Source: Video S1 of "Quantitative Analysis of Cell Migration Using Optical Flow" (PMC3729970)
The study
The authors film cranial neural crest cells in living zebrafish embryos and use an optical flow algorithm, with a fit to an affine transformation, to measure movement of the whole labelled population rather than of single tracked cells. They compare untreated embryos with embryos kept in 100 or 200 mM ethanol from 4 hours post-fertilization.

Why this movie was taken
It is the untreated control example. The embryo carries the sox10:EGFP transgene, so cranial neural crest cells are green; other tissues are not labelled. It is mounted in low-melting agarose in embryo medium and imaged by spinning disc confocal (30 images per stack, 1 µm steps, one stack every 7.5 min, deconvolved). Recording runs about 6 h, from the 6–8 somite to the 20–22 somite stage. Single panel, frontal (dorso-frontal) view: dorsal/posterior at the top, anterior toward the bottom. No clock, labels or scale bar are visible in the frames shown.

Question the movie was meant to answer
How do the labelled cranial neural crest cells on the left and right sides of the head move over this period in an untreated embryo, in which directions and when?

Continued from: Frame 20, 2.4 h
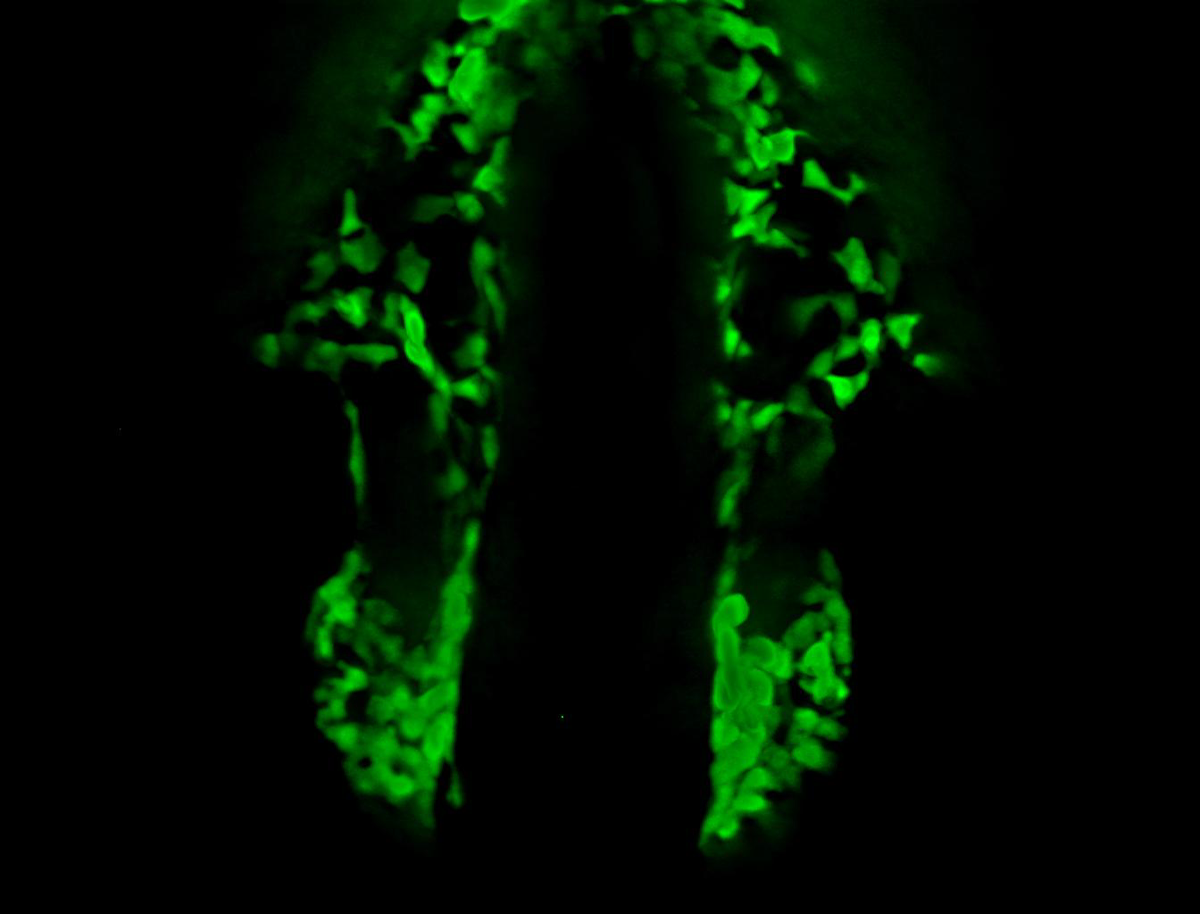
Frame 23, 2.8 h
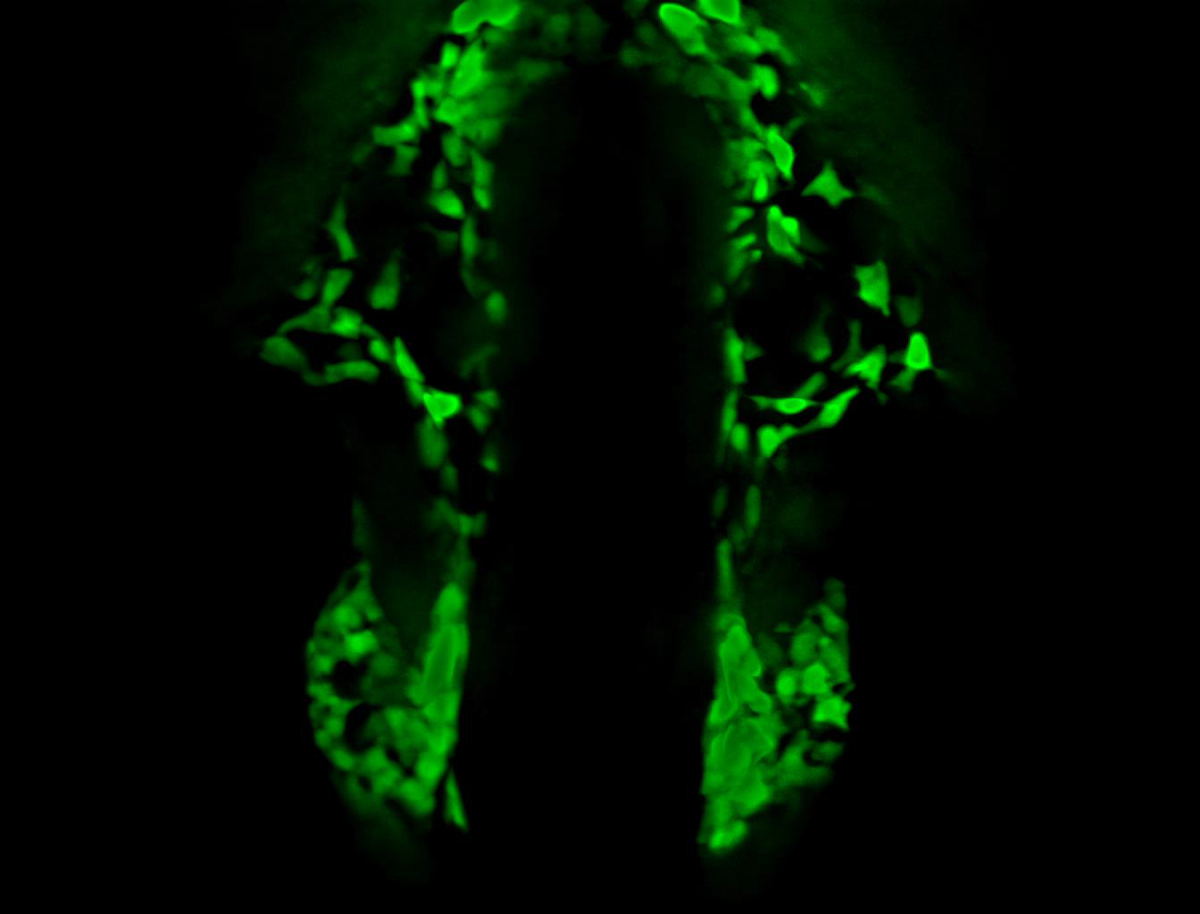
The crest keeps feeding the eye-brain corridor while the population in front of the eye packs together rather than advancing. On the right, corridor cells slide forward one to two cell lengths and now touch the stream's rear; on the left, several gather directly behind it. The bright rears of both streams also shift forward while the tips hold, so arriving cells are probably crowding against a stalled front. One slim cell on the left is an exception, pulling away from the sheet and stretching forward along the brain edge.

Behind the right eye, two lobe cells elongate into spindles aligned toward the corridor entrance, one touching a cell there. They change shape more than position, so the route looks organised but delivery through it remains unproven.

The left spindle advances steadily along the eye's outer edge, then dims near the cluster, probably sinking out of the imaged volume. Posteriorly, dim rounded cells from the two sides close in over the dorsal midline until less than a cell length separates them, and large bright cells appear on the right, consistent with later dorsal crest still arriving.

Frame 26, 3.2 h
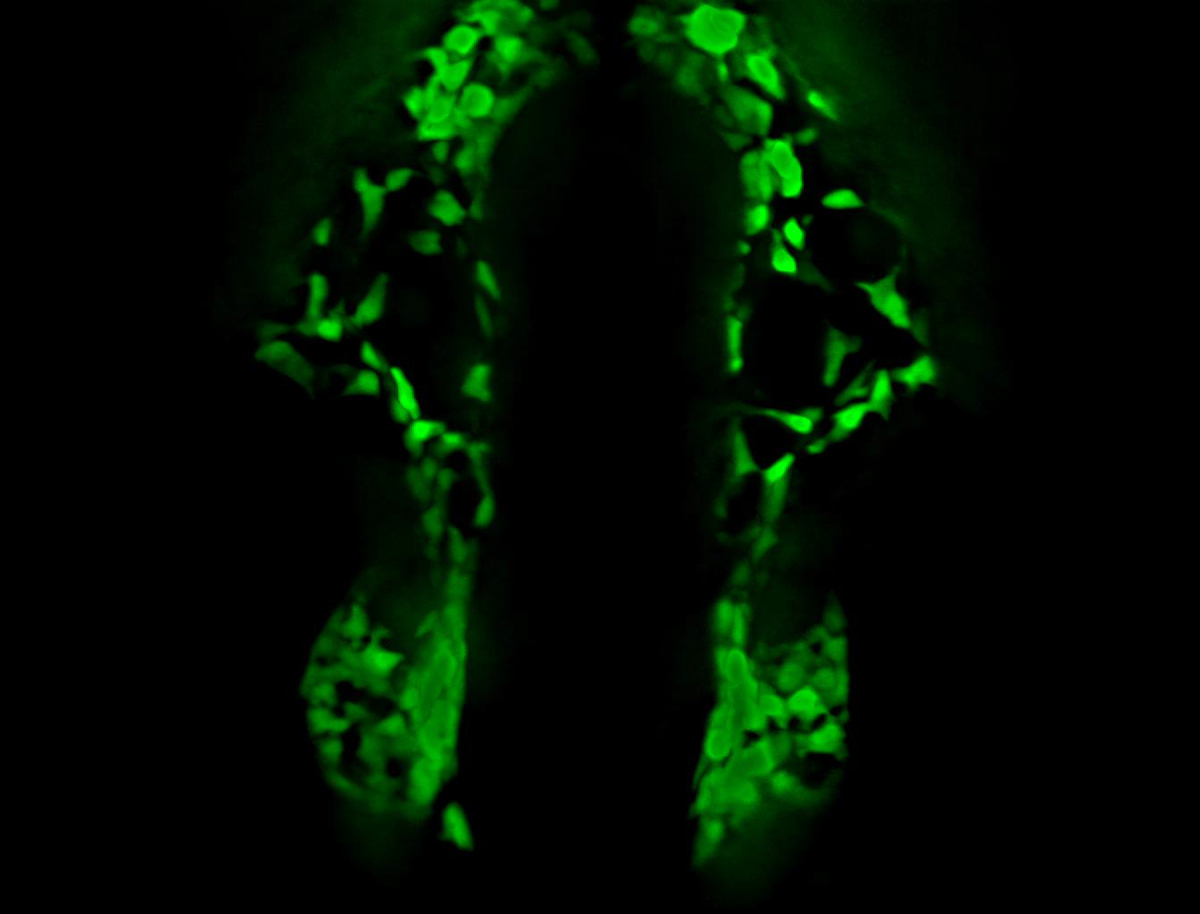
The crest now moves at least one cell into the mouth of the eye-brain corridor, the step I had called unproven. On the right, the cell at the entrance breaks contact with its spindle-shaped neighbour, turns to point along the corridor and shifts more than half a cell length into it. Corridor cells ahead close up on the stream's rear. The other spindle keeps its long process on the brain edge but its body stays in the lobe, so alignment alone does not mean entry. On the left, cells now form a nearly continuous path from lobe to stream.

The front still compacts rather than extends: cells inside both sheets shift forward by about half a cell length, but the right tip narrows and gains only about a quarter of one. The left scout does move on by nearly half a cell length, shortening and separating further from its sheet.

Right-lobe cells now line rounded unlabelled spaces, and one retracts its arms to lie along an edge; other tissue, perhaps mesoderm or placode, probably fills them. Posteriorly, several cells are large and rounded, but no division is visible.

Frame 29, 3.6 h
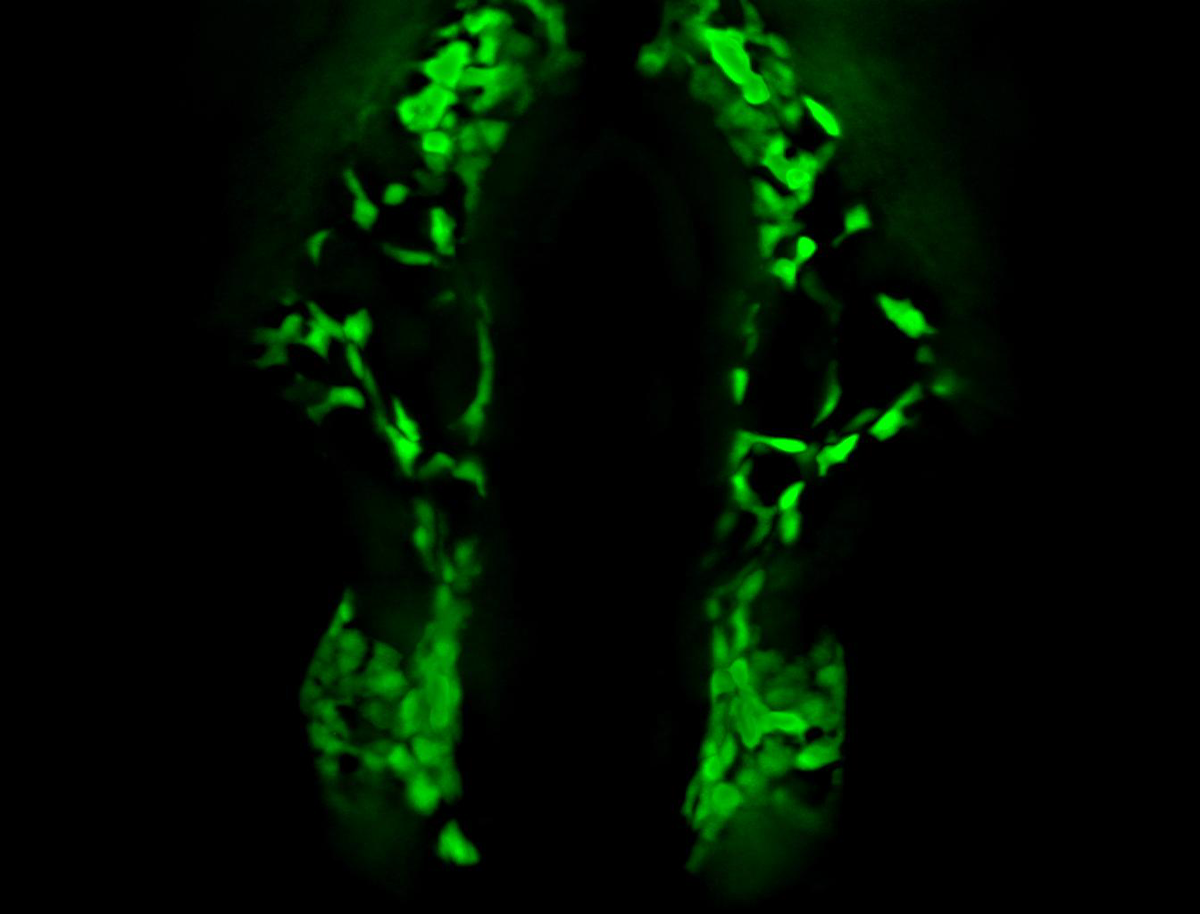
The lobes behind the eye keep creeping forward as loose groups, at about half a cell length or a little more in this interval on both sides. Their leading cells have been doing this for some time, so this is continued slow migration rather than a new start. Cells inside the anterior sheets move at a similar pace, but the right tip hardly gains ground while the left scout moves on, so the right front is still packing. On the right, two spindle-shaped cells meet end to end to form an almost unbroken arc along the eye's rear edge, slide past one another, then separate. Such brief contacts would let cells stay coordinated without becoming fixed neighbours.

The left corridor cells move forward faster than they are replaced, so the nearly continuous path I described is broken at its entrance. Behind the gap, lobe cells join into a thin strand along the presumed brain edge, a possible next supply.

In front of the eye, the left medial cells become rounder and the mesh closes, probably through crowding. Around the right lobe's unlabelled spaces, an inner cell thins along an edge and an outer one withdraws its rear arm, supporting the idea that other tissue shapes them.

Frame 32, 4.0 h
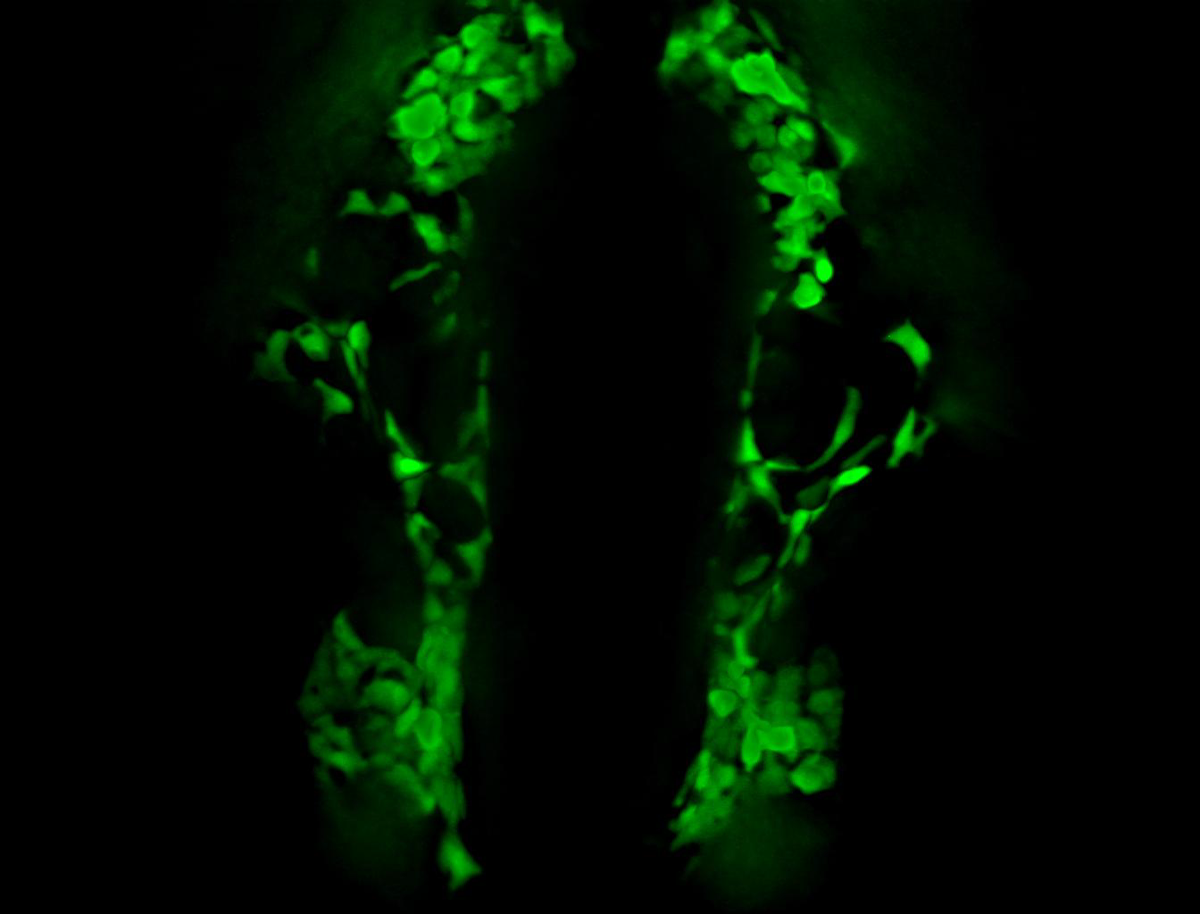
The crest is reconnecting its supply line behind the eye, closing the left-side break I described last time. Early in the interval, a left-lobe cell on the presumed brain edge stretches forward into the gap. Others then follow along the lateral side, so cells border a rounded unlabelled space at the corridor entrance, again suggesting that other tissue shapes their route. The strand behind them breaks up, so resupply remains intermittent.

On the right, a short, thick entrance cell thins and meets the curved spindle end to end, forming a cup-shaped arc; contacts here are evidently remade as well as broken. Corridor cells ahead line up to the front sheet. An outer lobe cell extends an arm inward, then withdraws it while moving forward.

The posterior masses on both sides gather into dense clusters beside the presumed brain, shifting forward and outward by about half a cell length each. They could supply the depleted lobes. They also resemble a second crest group known from other zebrafish embryos, which clusters beside the forebrain and midbrain at the eye's dorsal edge by 17-18 hours post-fertilization and heads for the outer side of the eye later [PMC7323998]; this movie cannot tell which. The anterior tips gain little, and the left scout regains contact with its sheet through a trailing process, so its separation was temporary.

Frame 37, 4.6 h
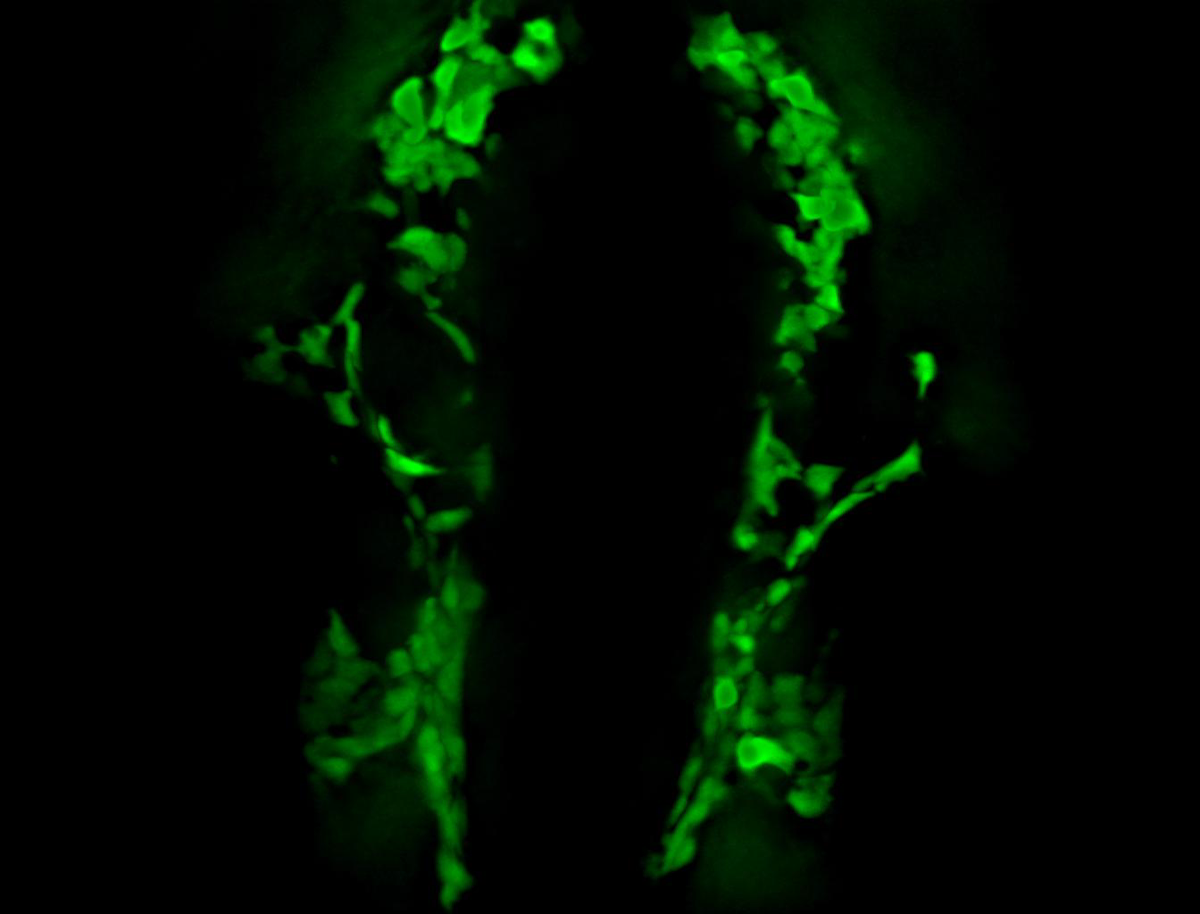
The posterior crest on the right extends a tip toward the eye while most of its mass moves outward. Small cells at the tip reach about two cell lengths farther forward and nearly meet the corridor entrance, partly because dim ones brighten or rise into view. The dense mass behind them shifts only about half a cell length forward and as far laterally, so any supply to the depleted lobe comes from a few leading cells, not from the mass as a whole. The thin chain previously bordering this gap fades early, probably sinking out of the imaged volume.

At the right entrance, the curved spindle withdraws its outer end and becomes compact beside the brain-edge cells. The forked outer cell meanwhile loses its fork, stretches inward and joins the remaining spindles in a straight line, so the arc is rebuilt by different cells. On the left, the posterior cluster barely advances, while a slim cell ahead of it curves around a rounded unlabelled space, again suggesting guidance by other tissue. The left corridor thins as its medial cells dim.

Both anterior fronts lengthen into narrow files along the presumed brain edge, and their tips gain about half a cell length; the left one now nears the edge of the field. The left scout has cells directly behind it, so crowding has not stopped forward movement altogether.

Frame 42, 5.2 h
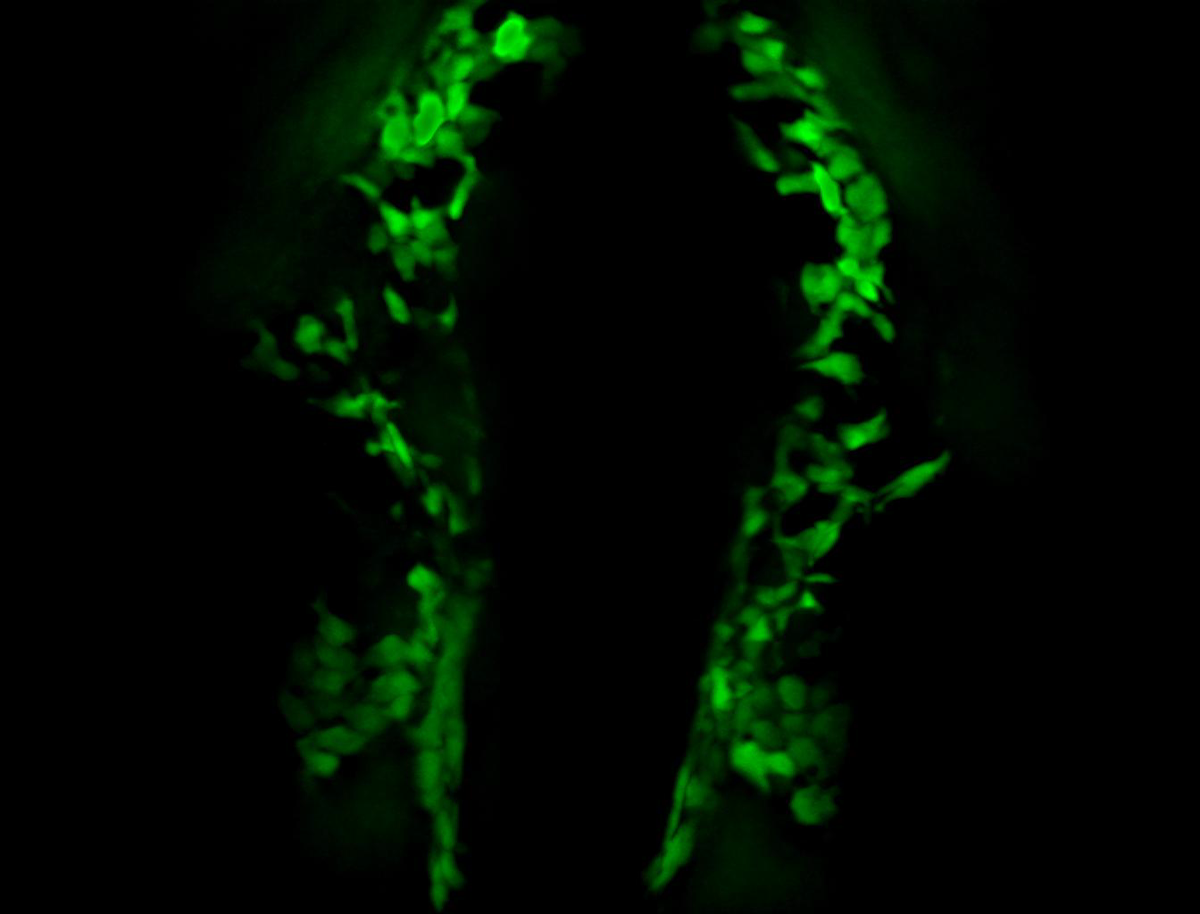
The crest behind the right eye connects with the posterior mass only briefly, then spreads outward. Early on, a brain-edge cell extends backward and meets the mass's tip. It then detaches at both ends, curls laterally around a rounded unlabelled space and shortens into a compact, transverse cell. Contact repulsion could explain this turn, but so could guidance by surrounding tissue. The posterior mass makes no net forward progress: its cells move laterally by most of a cell length and separate into rounded and elongated forms. They may be crawling outward, or the brain may be widening beneath them; zebrafish brain ventricles begin to inflate at about 18 hours post-fertilization [PMC2789765], close to this stage. The dense entrance cluster opens into a mesh, while the outer spindle shifts outward on a thin connection. Its isolated lateral neighbour thins and fades, probably sinking from view.

On the left, the posterior cluster loosens and sends two cells ahead, while a small rounded cell reaches the stream's rear, so delivery continues sparsely.

The right anterior tip gains less than half a cell length; the left tip has reached the edge of the field, so its advance can no longer be judged, but the cells behind it hardly move. Lateral cells in front of the eyes become rounder and more distinct, while the left medial file stays smooth and aligned, suggesting that this region is settling.

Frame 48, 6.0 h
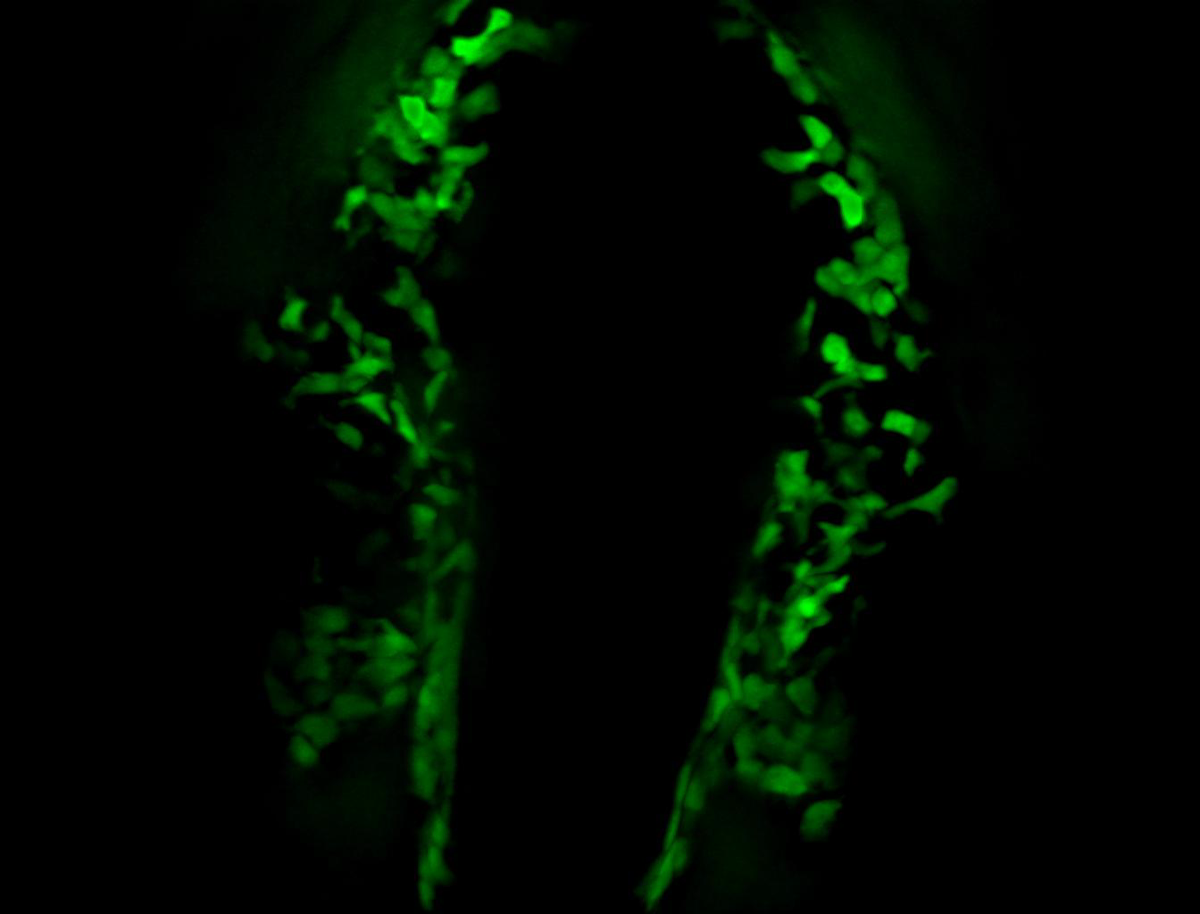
Single crest cells are bridging the gaps behind both eyes while the larger groups have stopped moving forward. On the left, cells sent ahead of the posterior cluster stretch into a chain along the brain edge and reach the corridor entrance beside a rounded unlabelled space. The cluster itself stays behind and only shifts slightly outward, and elongated cells now bridge the former corridor gap up to the stream's rear.

On the right, a cell detaches from the tip of the posterior mass, edges forward and meets the compact transverse cell; several neighbours become short and separate. The mass again moves laterally, by about half a cell length, rather than forward, so it holds its place beside the brain while individuals leave. Farther forward, brain-edge cells gather at the entrance, and the outer spindle broadens and forks while edging forward.

The right anterior tip gains less than half a cell length; the left one remains at the edge of the field, but cells in both sheets barely move. The front sheets have also become dimmer than the posterior clusters, having been brighter when they first spread. General bleaching would dim both, so these cells are either deeper or losing the reporter; in other work the early eye-covering crest stops making sox10 reporter by about 16 hours post-fertilization [PMC7323998]. Over the movie, the two sides follow the same route with different timing: early streaming along the brain, spreading around the presumed eye, then slow filling-in from behind.

